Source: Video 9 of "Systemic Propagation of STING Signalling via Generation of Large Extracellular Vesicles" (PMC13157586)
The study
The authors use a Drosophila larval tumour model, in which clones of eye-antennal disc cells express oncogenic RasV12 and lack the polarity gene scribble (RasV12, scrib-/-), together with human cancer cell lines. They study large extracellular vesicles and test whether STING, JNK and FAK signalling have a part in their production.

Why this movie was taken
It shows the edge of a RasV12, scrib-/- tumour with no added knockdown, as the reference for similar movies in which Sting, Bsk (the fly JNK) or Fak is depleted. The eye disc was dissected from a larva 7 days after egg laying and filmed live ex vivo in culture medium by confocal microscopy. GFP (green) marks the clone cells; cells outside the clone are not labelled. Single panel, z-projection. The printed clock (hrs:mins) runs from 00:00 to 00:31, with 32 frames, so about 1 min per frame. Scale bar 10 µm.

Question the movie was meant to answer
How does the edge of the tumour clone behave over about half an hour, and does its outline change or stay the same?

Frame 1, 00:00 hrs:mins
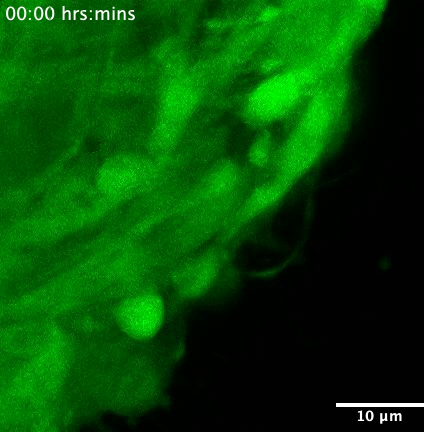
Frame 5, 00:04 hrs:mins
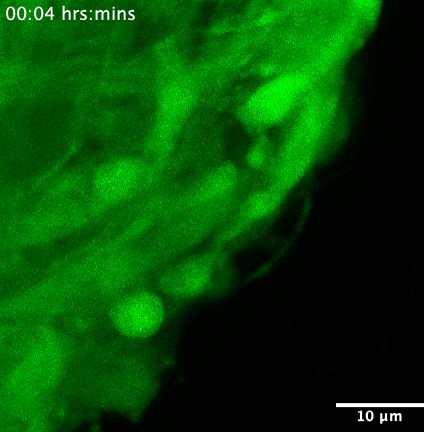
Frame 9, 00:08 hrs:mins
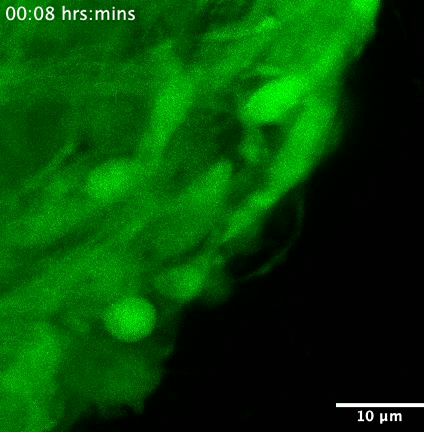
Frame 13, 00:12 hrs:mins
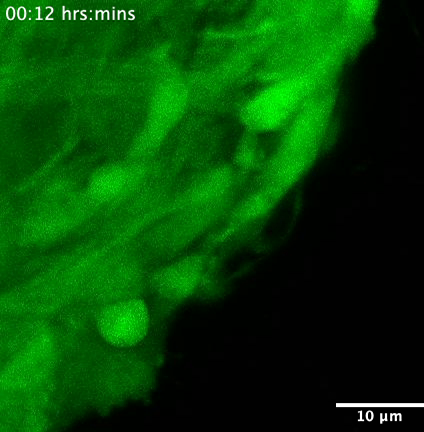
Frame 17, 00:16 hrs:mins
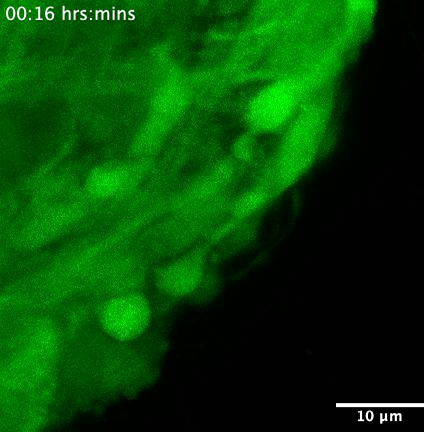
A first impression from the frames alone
A membrane loop bridges two points of the tumour surface and repeatedly sinks and bows without a visible free tip. Seen: a thin GFP-positive strand starts about 5 µm out, sinks close to the margin around frames 19-20, bows out again by frames 23-27 and ends closer in. For most of the movie both ends appear joined, with dim bridges across the gap. Established: filopodia, retraction fibres and cytonemes usually run from a cell to a target or substrate. Inference: a strand returning to its own tumour could be a clone-to-clone signalling bridge, a tether left by cells that separated, or a stretched sheet whose centre has opened. Such a strand could also be a source of large vesicles if it pearled or broke. The background does not explain it.

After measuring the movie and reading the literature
Holed membrane fringe flexes on fly tumour edge
At the edge of one live fly tumour, a thin curved strand with cross-links back to the tumour draws in and partly swings out over half an hour; it looks more like the rim of a thin, holed fringe or a small net of filaments than a single looping filament, but a flat projection cannot settle which.

The deciding tests, a z-stack, membrane and actin markers and cutting, cannot be run here, and my one test for a film across the gap was inconclusive. What follows rests on one structure in the only control edge movie.

A thin GFP-positive strand does stand off the tumour margin. It gives a separate outer peak in 90% of line-frames, against 0.6% on bare margin in the same movie and 0.2% in the Bsk-i movie. Measured from the neighbouring margin, it lies about 5.1 µm out at the start, draws in to 2.05 µm at frame 20, returns to 3.1-3.6 µm by frames 25-29 and ends near 2.9 µm. There is one large inward movement, one clear return and two small rebounds, so 'repeatedly' overstates it. Bleaching is slight, no frame is repeated, and measuring from the margin excludes drift.

A single bare loop is too simple. A septum divides the space behind the strand into two windows, a spur stands out from the rim in frames 1-3, and a bright oblique strand crosses in frames 28-32, when the lower limb no longer reaches the teardrop cell. A straight filament with a free tip leaves the upper anchor in frames 1-5, 14-16 and 30-32. I favour the rim of a thin, holed fringe, or a small net of joined filaments, on the marginal cells (inference, about 0.5). Against a sheet, the upper window is at first as dark as bare margin. Crossing filopodia from two cells remain a serious rival. A signalling bridge has no support, and no vesicle was seen to form from the strand.

Of five other movies, one has something similar: the Sting-i R-1 edge carries a dim band 1.0-1.5 µm off the margin that hardly moves. Whether it is the same kind of structure is untested. The Bsk-i and two Fak-i movies lack one, and the fifth cannot resolve one. One movie per genotype is no comparison, and whole-edge movement in the Sting-i movie equals control at one of two thresholds.

The source paper calls this edge 'highly dynamic' and suggests blebbing. The control panel of Figure 5f matches this field, with ring-like extra contours where the loop lies, so the strand is plotted but not named. By my outline measure the loop holds 23% of edge pixels and 25-29% of movement; most of the edge motion lies elsewhere.

Bending filopodia (PMC8960877) and folding ruffles (PMC8042924) are known. This is an undescribed instance of familiar behaviour, with a modest caution that edge movement in this movie is not only blebbing.

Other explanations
1) Two or more filopodia from different cells crossing or touching in projection, then sliding. For: free-tip filament at the upper anchor, crossing strand at frames 28-32, changed lower end, dark windows. Against: one smooth rim for 29 min. 0.28. 2) Tether or retraction fibre between separated cells (0.10), or signalling bridge (0.02). For: two attachments; filaments bend and buckle in other cells (PMC8960877). Against: septa and branching; no separation, cargo or signal seen. 3) Fold of overlying tissue, debris, or an edge-hugging cell. For: the dim, nearly static band in Video 10 could be this. Against: the strand in Video 9 is narrow and remodels. 0.09. 4) Imaging artefact. Against: 90% detection against 0.6% control, little bleaching. Below 0.01. 5) Source of large vesicles: no pearling or detachment seen by eye in 32 frames; not supported.

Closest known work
Nearest opened: PMC8042924 (opened, passages): Rac1-driven sheet-like ruffles that fold, collapse and unfurl; differs in being dorsal ruffles of RPE1 cells. PMC8960877 (opened, passages): filopodia and pulled tethers that bend, coil and buckle; differs as single filaments of cultured mammalian cells. PMC13157586 (source, opened): same movie, edge movement plotted and ascribed to blebbing; the strand is not described in passages read. PMC12000455 (opened, passages): cytonemes in wing discs, linking layers rather than returning to the same edge. PMC7366633 (abstract only): actin-rich invasive protrusions of RasV12 cells in fly midgut. PMC6786653 (not opened; reference list of PMC12000455): cytonemes in fly tumour growth; a lead. Eight searches showed no paper describing an edge strand attached at both ends on a RasV12, scrib-/- clone. Left as new: one example of a flexing, cross-linked arc at such an edge; the behaviour itself is familiar.

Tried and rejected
Whole-frame registration gave 2-px jumps and was not used. Enclosed hole area by threshold was unstable and is not relied on. The film test was inconclusive or against a sheet: upper window as dark as bare margin early and often darker when the gap is narrow. Single-line kymographs lost the strand on some frames, so 11 lines were pooled. Pearling or vesicle release was looked for by eye and not seen. Whole-outline movement: control 0.22 and 0.18, Sting-i 0.18 and 0.18, Bsk-i 0.12 and 0.10 µm per frame at thresholds 8 and 60; at threshold 60 control and Sting-i do not differ, which speaks against calling the Sting-i edge as a whole stiller; no genotype claim is made. The Sting-i band was detected at a lower edge level (40) than the loop (60), so the 80% and 90% are not strictly comparable.

